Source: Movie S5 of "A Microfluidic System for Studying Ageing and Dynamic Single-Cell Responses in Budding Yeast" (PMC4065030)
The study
The authors build a microfluidic device, ALCATRAS, to film single budding yeast cells for long periods. Mother cells are held in an array of traps, each made of two PDMS pillars; the flow of medium is intended to carry daughter cells away. They test how the device performs and use it to study ageing, the cell cycle and stress responses.

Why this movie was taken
It is the fluorescence channel of a long experiment in ALCATRAS 2, the version with more widely spaced traps. The yeast (S288C background, GFP collection) express Hsp104p-GFP, a heat-shock protein used as a marker of protein damage; brighter means more GFP signal. The single panel, in greyscale, is assembled from 55 microscope fields, imaged every 10 min with a 60x objective at 30°C. Medium flows from left to right. The printed clock (hours:minutes) runs from 00:00 to 67:40. No scale bar is given. A companion movie shows the DIC channel.

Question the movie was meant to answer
How do the Hsp104p-GFP signal and the distribution of cells across the device change, if at all, over the experiment?

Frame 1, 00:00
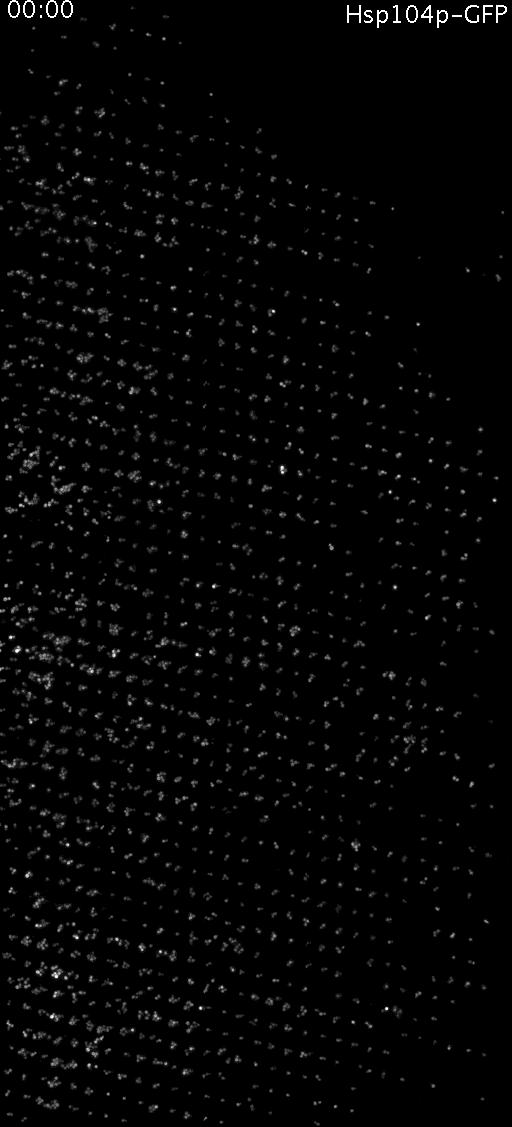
Each budding yeast mother here is held between two PDMS pillars, dividing in fresh medium that should wash her daughters downstream. The cells carry Hsp104p-GFP, a fusion to a ring-shaped ATPase that, in other work, pulls misfolded proteins out of aggregates together with Hsp70 and Hsp40. In other work on young mothers, Hsp104p-GFP forms at most a small nuclear focus; with age the focus enlarges, cytosolic foci appear and overall signal rises (PMC5425278). Mothers keep the age-associated deposit and do not pass it to their buds (PMC4635334). The signal therefore reports chaperone abundance and, indirectly, protein damage. The experiment asks whether that signal rises as the mothers age over nearly three days, and whether the traps keep their cells while shedding progeny.

At the start, the population has a low, fairly uniform Hsp104p-GFP level, as expected for basal expression, with only scattered brighter cells that may be stressed or older. Most occupied traps hold one cell or a small group, so the cells mark out the trap lattice. Some groups are probably mothers with buds, others cells loaded together. Upstream traps carry more and larger clusters, probably because they caught cells first during loading, while downstream occupancy is sparser. At this scale, single aggregates cannot be distinguished from diffuse signal.

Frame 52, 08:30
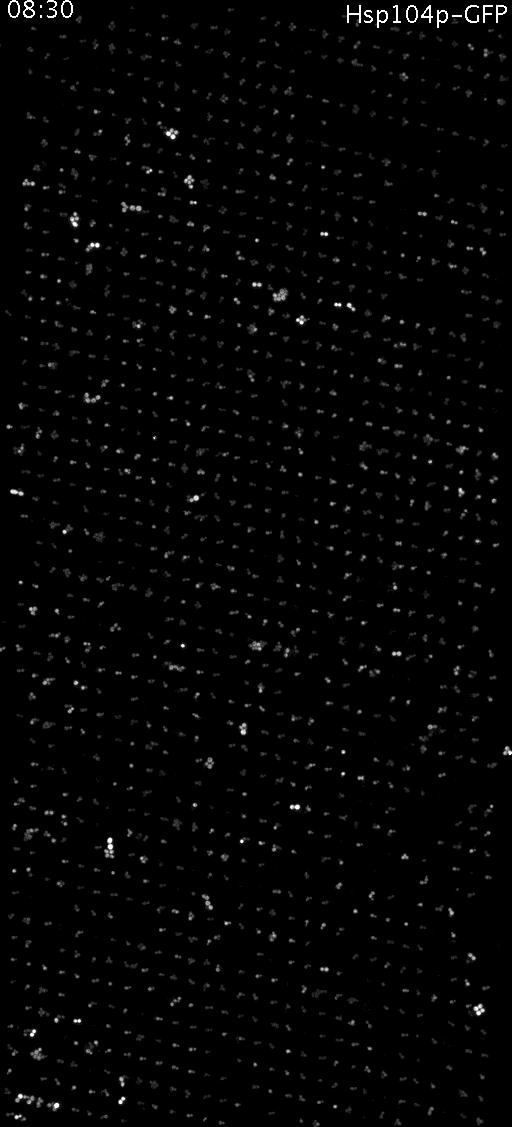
The flow is evening out the population: crowded upstream traps lose their extra cells, while empty downstream traps gain occupants. Much of the downstream filling happens by about 01:20, and the vacant corner is colonised more slowly, until by 08:30 most traps hold one cell or a small mother–bud group. The recruits are probably daughters or loosely held cells caught as they drift, so the initial sparseness downstream was an unfinished stage of loading. One clump among the downstream traps swells until about 04:00 and is then largely stripped away, an early sign that retained progeny can be lost.

Hsp104p-GFP first rises and then falls. The typical trapped cell brightens by about a fifth until roughly 01:20, then drops below its starting level by 08:30. Chaperone induced by the handling of loading and later diluted by growth would fit, although bleaching could contribute to the fall. Cells also diverge: from about 02:50 a minority brighten, and one bright cell near the upstream side becomes a short bright chain by 07:00. Neighbours sharing the signal could be a mother and daughters inheriting abundant chaperone, or cells under a local stress. With only hours elapsed, advanced replicative age is an unlikely general cause.

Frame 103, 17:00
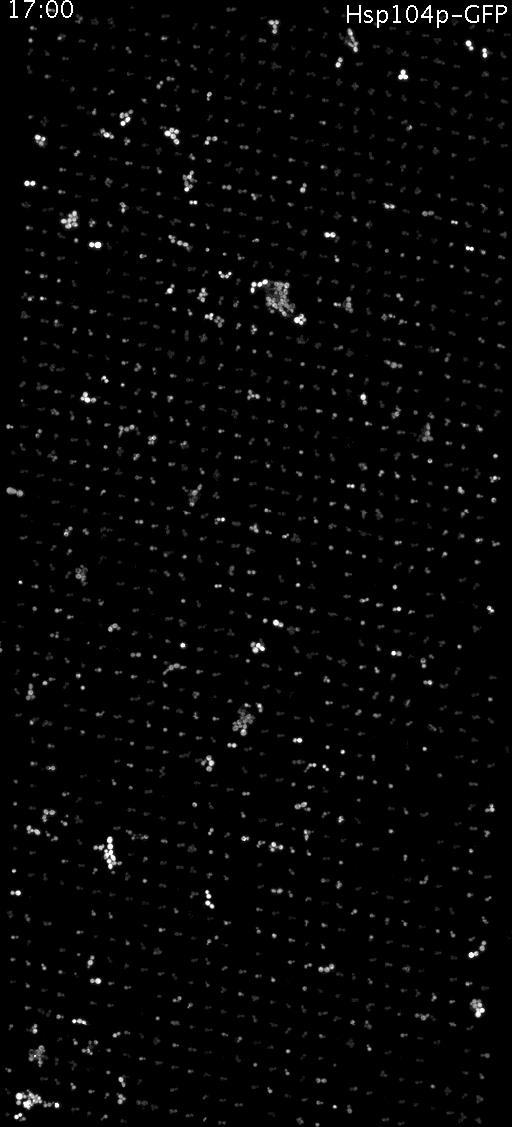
Most mothers still shed their daughters, as traps generally hold one cell or a small mother–bud group, but at a few sites progeny stay behind and build microcolonies. The largest, in the upstream half, grows steadily from under ten cells to a few dozen. In rich medium yeast can double about every 90 minutes, so even this clump has probably lost many daughters or is dividing slowly. Retention is not permanent: a nearby chain loses most of its cells between about 12:40 and 15:40.

Hsp104p-GFP is higher in a growing minority, while the typical cell stays dim. The big colony is only moderately bright although crowded, so crowding alone does not produce the strongest signal. One very bright pair near the upstream edge remains two cells throughout, suggesting arrested or very slow division, where chaperone would accumulate undiluted. Other bright groups do gain cells, however, so high Hsp104p need not mean arrest; inherited abundance or stress remain possible. Age-related damage may be starting to contribute in some mothers, but this cannot be separated here.

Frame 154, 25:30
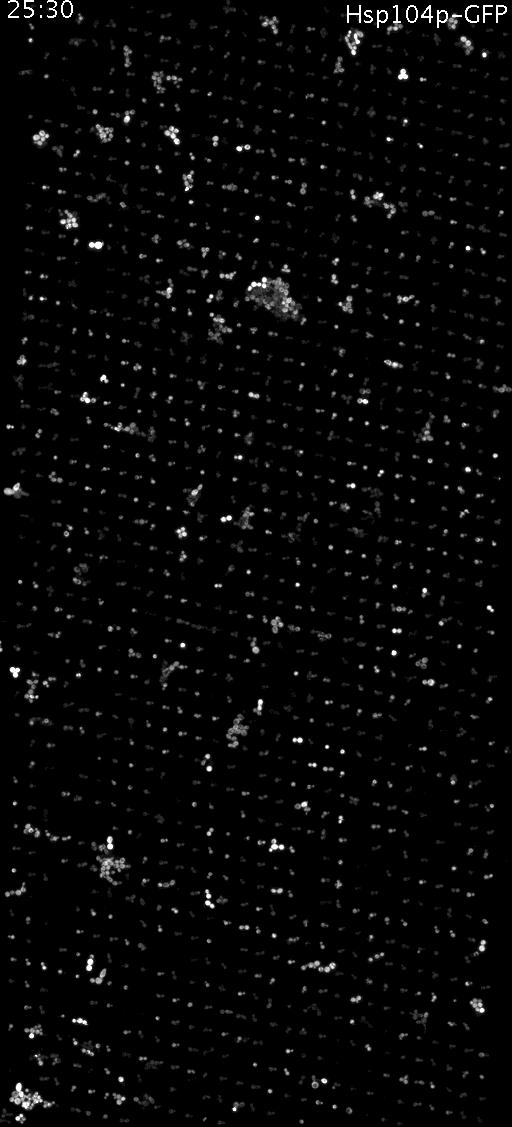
The mothers still fill most of the lattice, but the traps are retaining more progeny: new small clusters appear mid-device, and a short chain downstream of the largest microcolony grows to roughly a dozen cells. The largest colony expands by only about a third over these eight and a half hours, far slower than freely dividing yeast, so shedding at its edge is probably nearly balancing division, or division has slowed.

That colony shows that Hsp104p level depends on the cell or its lineage more than on crowding. A handful of very bright cells persist at its upstream edge, touching much dimmer neighbours, which weakens a shared local stress as the explanation. In the lower upstream region, a bright chain loosens into a larger, dimmer cluster, mostly after 22:40, with bright cells left at one end. Probably resumed division diluted the chaperone, though dim daughters replacing lost bright cells would look similar.

Brightness does not guarantee retention: several bright pairs vanish, by washout or death. The steady pair near the upstream edge enlarges and brightens without multiplying. Across the traps, strongly signalling cells climb to about a quarter of sites, from roughly one in six at 17:00, while the dimmest quarter stays unchanged. That selective rise argues against display scaling and would suit ageing or stressed mothers, although cell replacement cannot be excluded.

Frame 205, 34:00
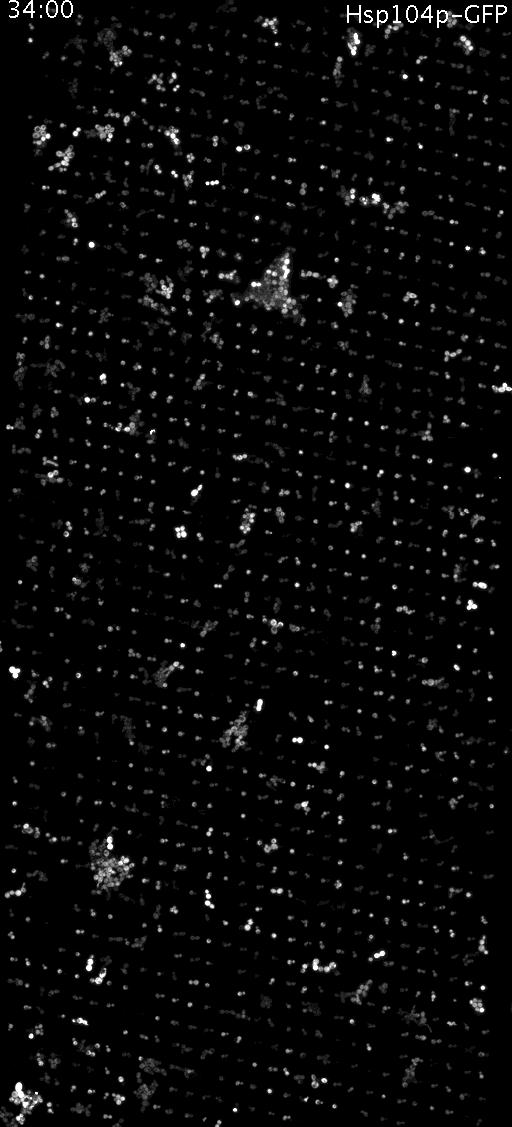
The traps are now gaining and losing progeny at the same time, so retention spreads without becoming permanent. Dim new clusters appear across the lattice, probably dividing lineages that dilute their Hsp104p by growth. A loose cluster just upstream of the largest colony expands. Another beside it grows until about 29:40, then breaks up by 32:40, as expected when flow strips off weakly held daughters.

The largest colony grows by about 40% while it reshapes from a compact clump into a triangle. Its bright cells end up inside and along a new arm, while the core stays dim, again pointing to differences between cells rather than crowding. The lower upstream colony enlarges but keeps bright cells at its edge, favouring division by dimmer cells as the source of growth.

The long-static bright pair loses its larger, downstream member at about 33:00. Its size and stalled division would suit an old or arrested cell, but lysis and washout look alike here. Hsp104p-GFP keeps rising among trapped cells generally: about 30% of traps now hold a strongly signalling cell, and the typical trap has brightened too, while the dimmest quarter has changed little. In other work overall Hsp104p-GFP increases in ageing mothers (PMC5425278), so ageing is a plausible cause, but these traps can also exchange cells.

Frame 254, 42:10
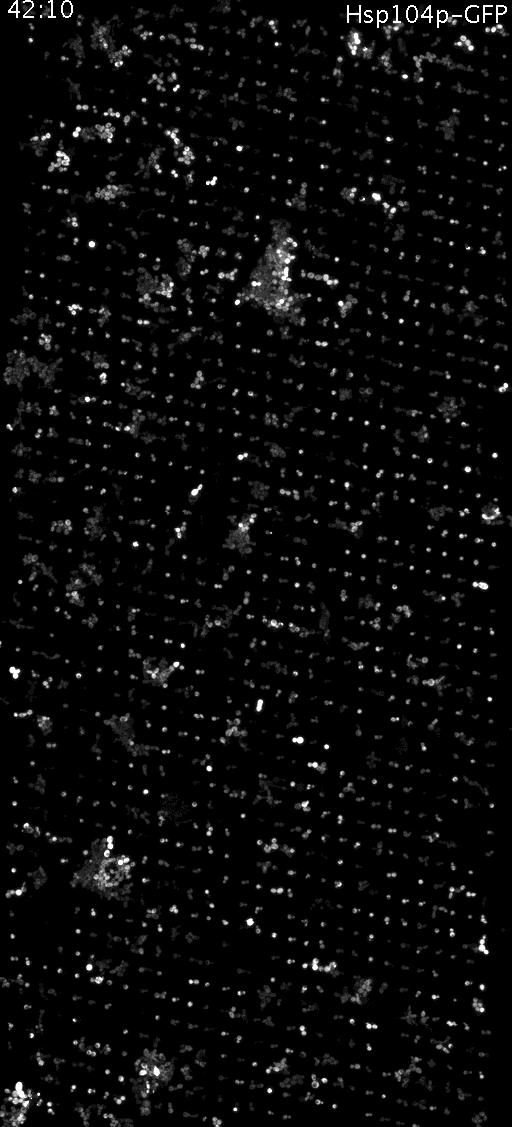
Retention is now outpacing loss at several sites, mainly through dividing, dim lineages. The largest colony fills out, most clearly by 39:30: dim cells pack its upstream side while bright cells stay lined along its downstream edge. The lower upstream colony develops a similar arrangement. Slowly dividing, chaperone-rich cells may be wedged against pillars while faster-dividing progeny dilute their Hsp104p and fill the space, though flow could also sort or pack the cells this way. New dim clusters expand near the upstream edge, and one in the lowest part of the device enlarges around a very bright cell, perhaps a mother retaining damage.

Shedding continues elsewhere: a mid-device cluster shrinks to a few cells by about 39:30, and several bright chains and groups lose members. The survivor of the long-static pair stays single for another eight hours while its signal creeps up by about a tenth, which fits an intact, arrested cell still accumulating chaperone better than a dead one. Among trapped cells in uncrowded surroundings, Hsp104p-GFP still edges upward: nearly a third now signal strongly, against about a tenth at 08:30, while the dimmest quarter stays flat. Many traps therefore hold cells accumulating chaperone, plausibly ageing mothers, beside others that keep diluting it.

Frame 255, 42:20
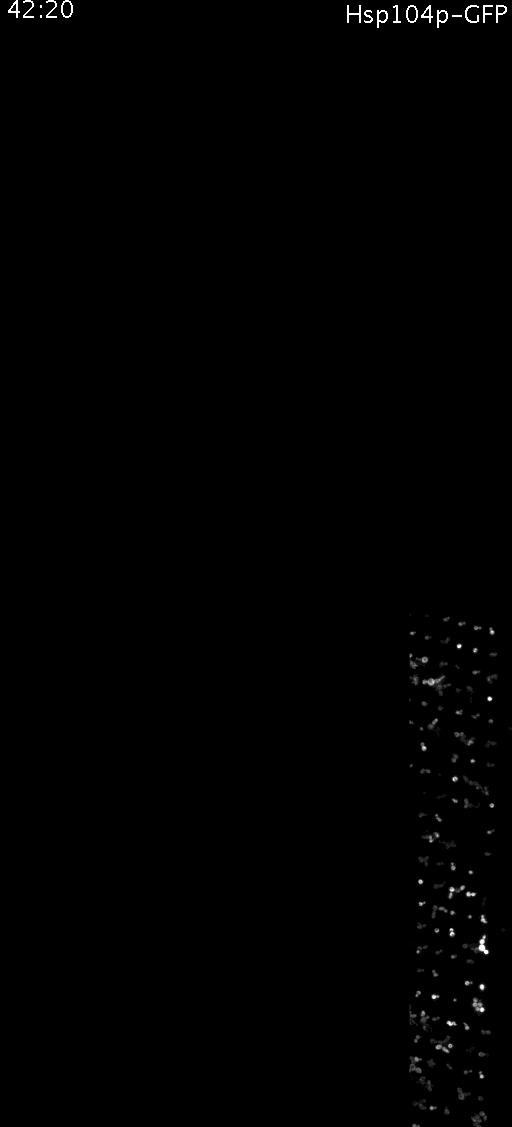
The yeast show no biological change that this interval can establish. Most of the array is missing at 42:20 because most microscope fields were not recorded or assembled, so the blank area does not mean that cells died, washed out or lost Hsp104p-GFP. The missing region ends along straight field borders rather than following colonies or flow. Ten minutes is also only a small part of a yeast division cycle, too short for slow loss of a chaperone by dilution.

In the downstream strip that remains, mothers and small groups still mark the trap lattice, and the brightest cluster near the outlet keeps its place and strong signal beside dim neighbours. Both retention and cell-to-cell differences in Hsp104p therefore continue there. The largest colony, the lower upstream colony and the survivor of the long-static pair cannot be assessed until their fields return, and population brightness or occupancy should not be measured from this time point.

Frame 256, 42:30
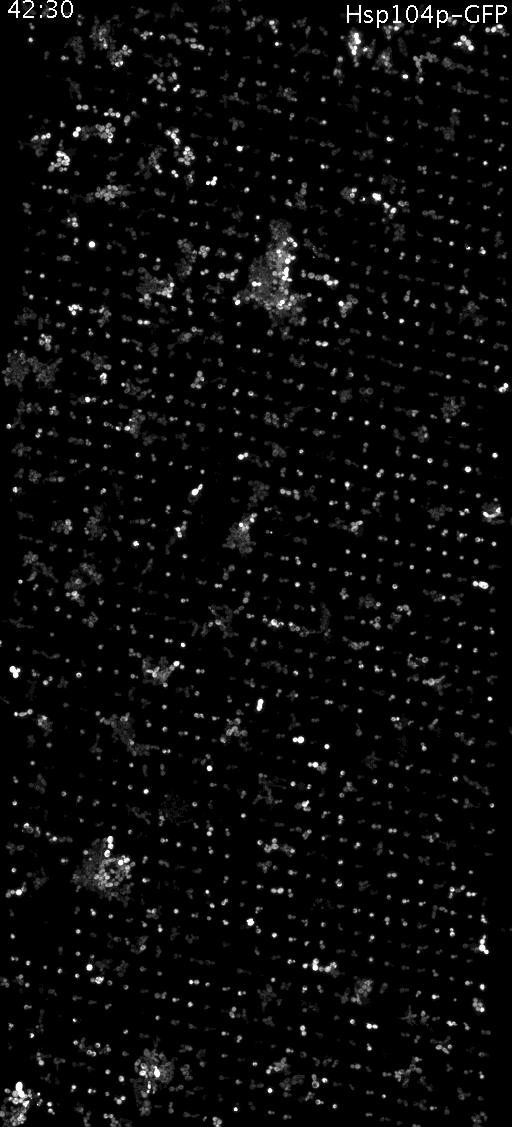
The mothers are back in view across the whole lattice, with their clusters in place, so the blank at 42:20 was missing data and not cell loss. The largest colony still has chaperone-rich cells along its downstream edge and packed dim cells upstream, and the lower upstream colony also remains. The probable survivor of the long-static pair is still single and intensely bright, consistent with arrest or an intact dead cell. The downstream strip that stayed visible keeps the same Hsp104p-GFP brightness through the interruption, so the gap brought no detectable chaperone response.

Many of the larger, brighter cells have a bright rim around a darker centre. Hsp104p is known to be mainly cytosolic and nuclear, so this probably marks cytosol pushed outward by a large vacuole, although focus can contribute. In these cells, much of the higher signal therefore seems spread through the cytosol, so brightness alone does not show protein aggregation.

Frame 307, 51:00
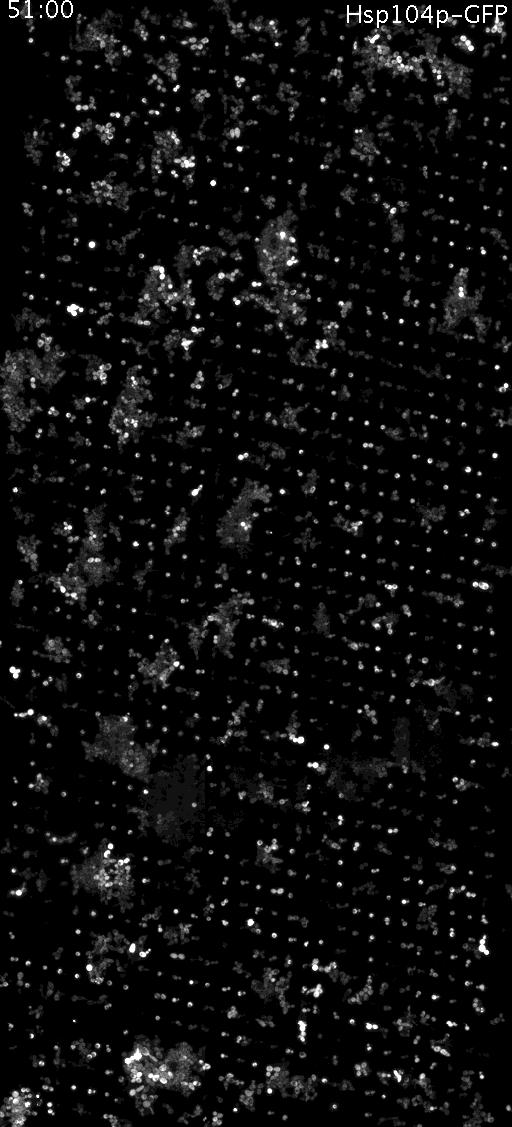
Progeny retention is now widespread, and the expanding colonies are mostly dim, as expected if dividing cells dilute their Hsp104p. Clusters enlarge throughout the lattice, including one near the outlet that becomes conspicuous from 48:10. The dimmest, in the lower half, spreads from a barely visible patch into a dense block around the traps, its faint area doubling about every two and a half hours, as expected from division. In the companion DIC movie this block is a packed colony of individually visible cells, smaller than the trapped mothers and the neighbouring fluorescent progeny. It may be a fast-dividing, low-Hsp104p lineage, a non-GFP variant or a contaminant.

The largest colony loses its middle by 44:00. Dim cells then fill in beside its surviving bright arc and rejoin the halves by 48:10, before the lower half sheds again. Its upstream neighbour grows, then fragments between 49:40 and 51:00. Growth therefore bridges traps, while flow probably tears the weakly held mass apart.

In the lowest large colony, bright cells sit mainly upstream, weakening flow sorting as a general explanation. The static survivor remains single and brightens slightly further. Isolated trapped cells gain little more signal over this interval, so their earlier rise is levelling off.

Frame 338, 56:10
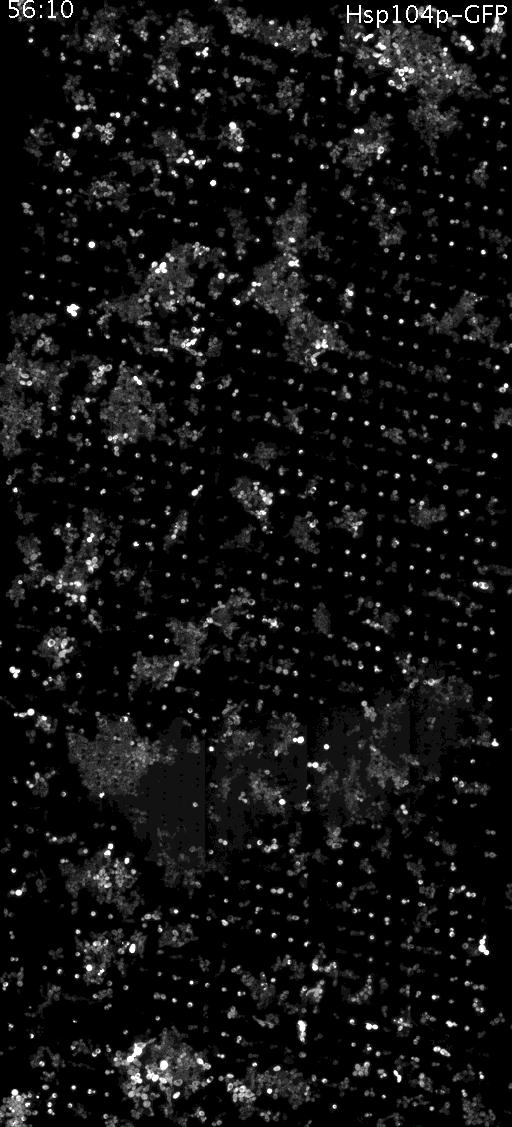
Growth of low-Hsp104p cells now overwhelms shedding in the lower half. The dim block and patches farther downstream expand step by step into a broad band across most of the device, the faint area still doubling in just under three hours; its straight internal edges are field borders. The companion DIC movie shows the band filled with tightly packed cells, including its faintest part, where Hsp104p-GFP does not resolve them. Dividing cells therefore fill the gaps between traps and probably hinder the flow that should remove them. Microcolonies are known to impede medium flow in this type of device (PMC12491530). Scattered bright cells still show within the band.

Elsewhere, flow still strips colonies. The largest loses much of its upper lobe by 51:50, then dim cells refill it and bridge to a bright group below by 56:10. A mid-device colony abruptly loses its dim bulk after 55:40, leaving mainly brighter cells, as if progeny wash away around trapped founders. Yet the near-outlet colony loses its bright members around 53:40, so high Hsp104p does not ensure retention. The static survivor and isolated mothers show no clear change.

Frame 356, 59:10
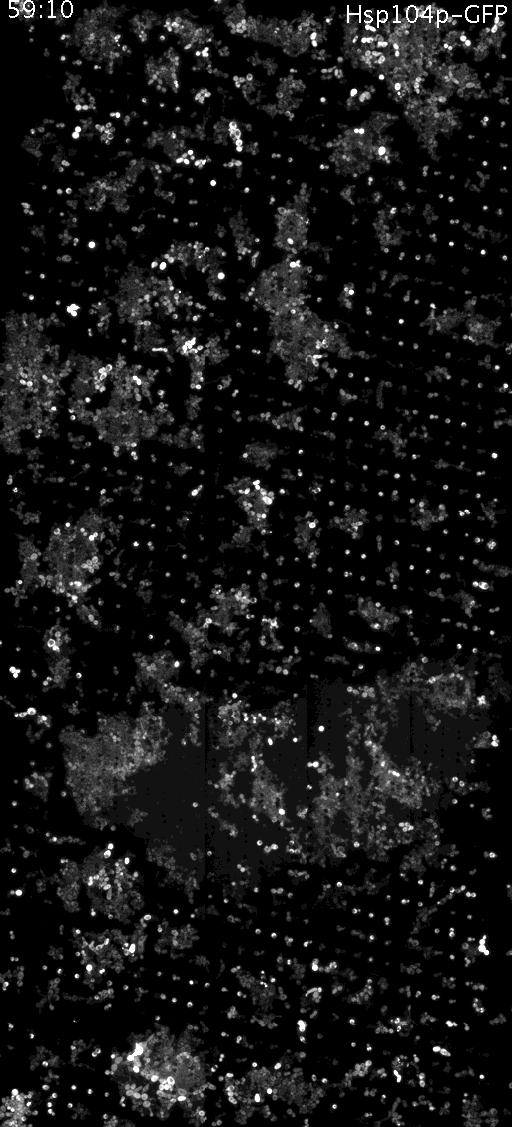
The dim band now behaves like two intermixed populations. A faint layer surrounds the pillars and creeps outward, while brighter, resolved Hsp104p-GFP yeast form an expanding network inside it. The layer is not empty background: in the companion DIC movie it is a carpet of packed, individually visible cells, finer-grained than the fluorescent yeast beside them. Cells with almost no Hsp104p-GFP are thus growing around the labelled ones. They could be a lineage that has lost or barely expresses the fusion, or a contaminant; brightness and size alone cannot decide.

Within the band, Hsp104p-GFP rises in several groups, gradually from about 57:40, with bright chains by 59:10. Obstructed flow may be depleting nutrients: in other work, starvation and stress raise Hsp104p through the Msn2/4 and Hsf1 transcription factors. Rearrangement of already bright cells could also contribute.

Elsewhere, colonies near the upstream edge keep thickening, mainly with dim cells, while one just above the band holds until 58:40 and then abruptly loses much of its mass, as expected from washout. Isolated mothers show no clear general rise.

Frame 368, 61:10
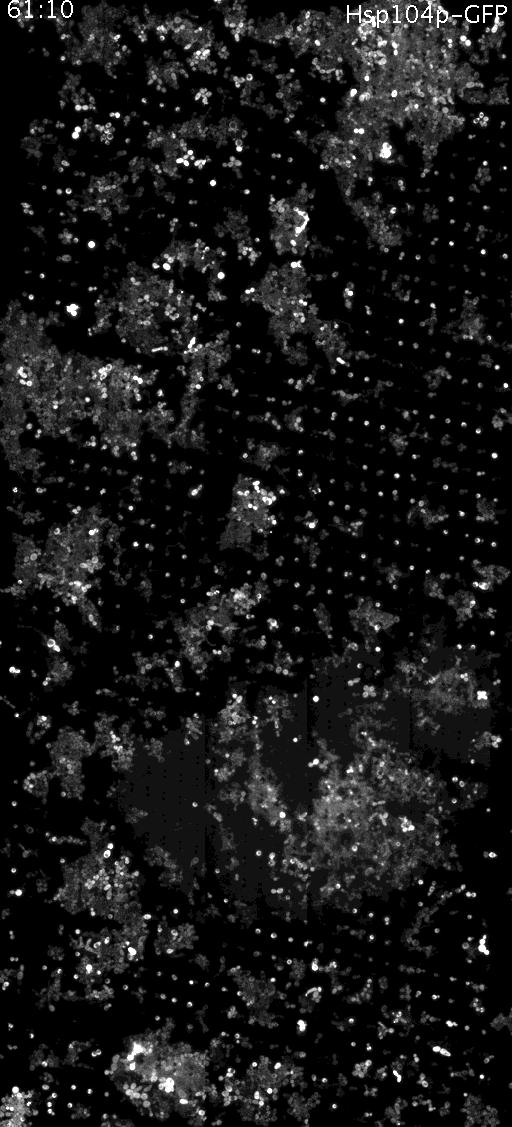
The trapped yeast continue to cycle between growth and washout, and one sudden loss helps separate the two populations in the band. The upstream colony bordering the faint layer holds until 60:30, then loses most of its mass by 60:50, leaving small groups around traps. The layer beside it stays in place and still creeps outward elsewhere. Since the companion DIC movie shows the layer as closely packed cells, it probably resists because its small cells are wedged tightly among pillars and one another; nothing here shows that they are glued down or what they are.

Downstream, yeast fill a patchy network into a dense colony, probably through division behind obstructed flow. Its signal rises gradually, but packing and overlap could explain this without more Hsp104p per cell. The bright chain near the band's upper edge breaks up by 59:30, so starvation induction is a weaker explanation there than rearrangement of already bright cells.

Two crowded upstream colonies merge, and the large colony at the upper outlet side extends to join a neighbour while its own signal starts to climb. A mid-device column loses much of its dim middle. Isolated mothers show no clear rise.

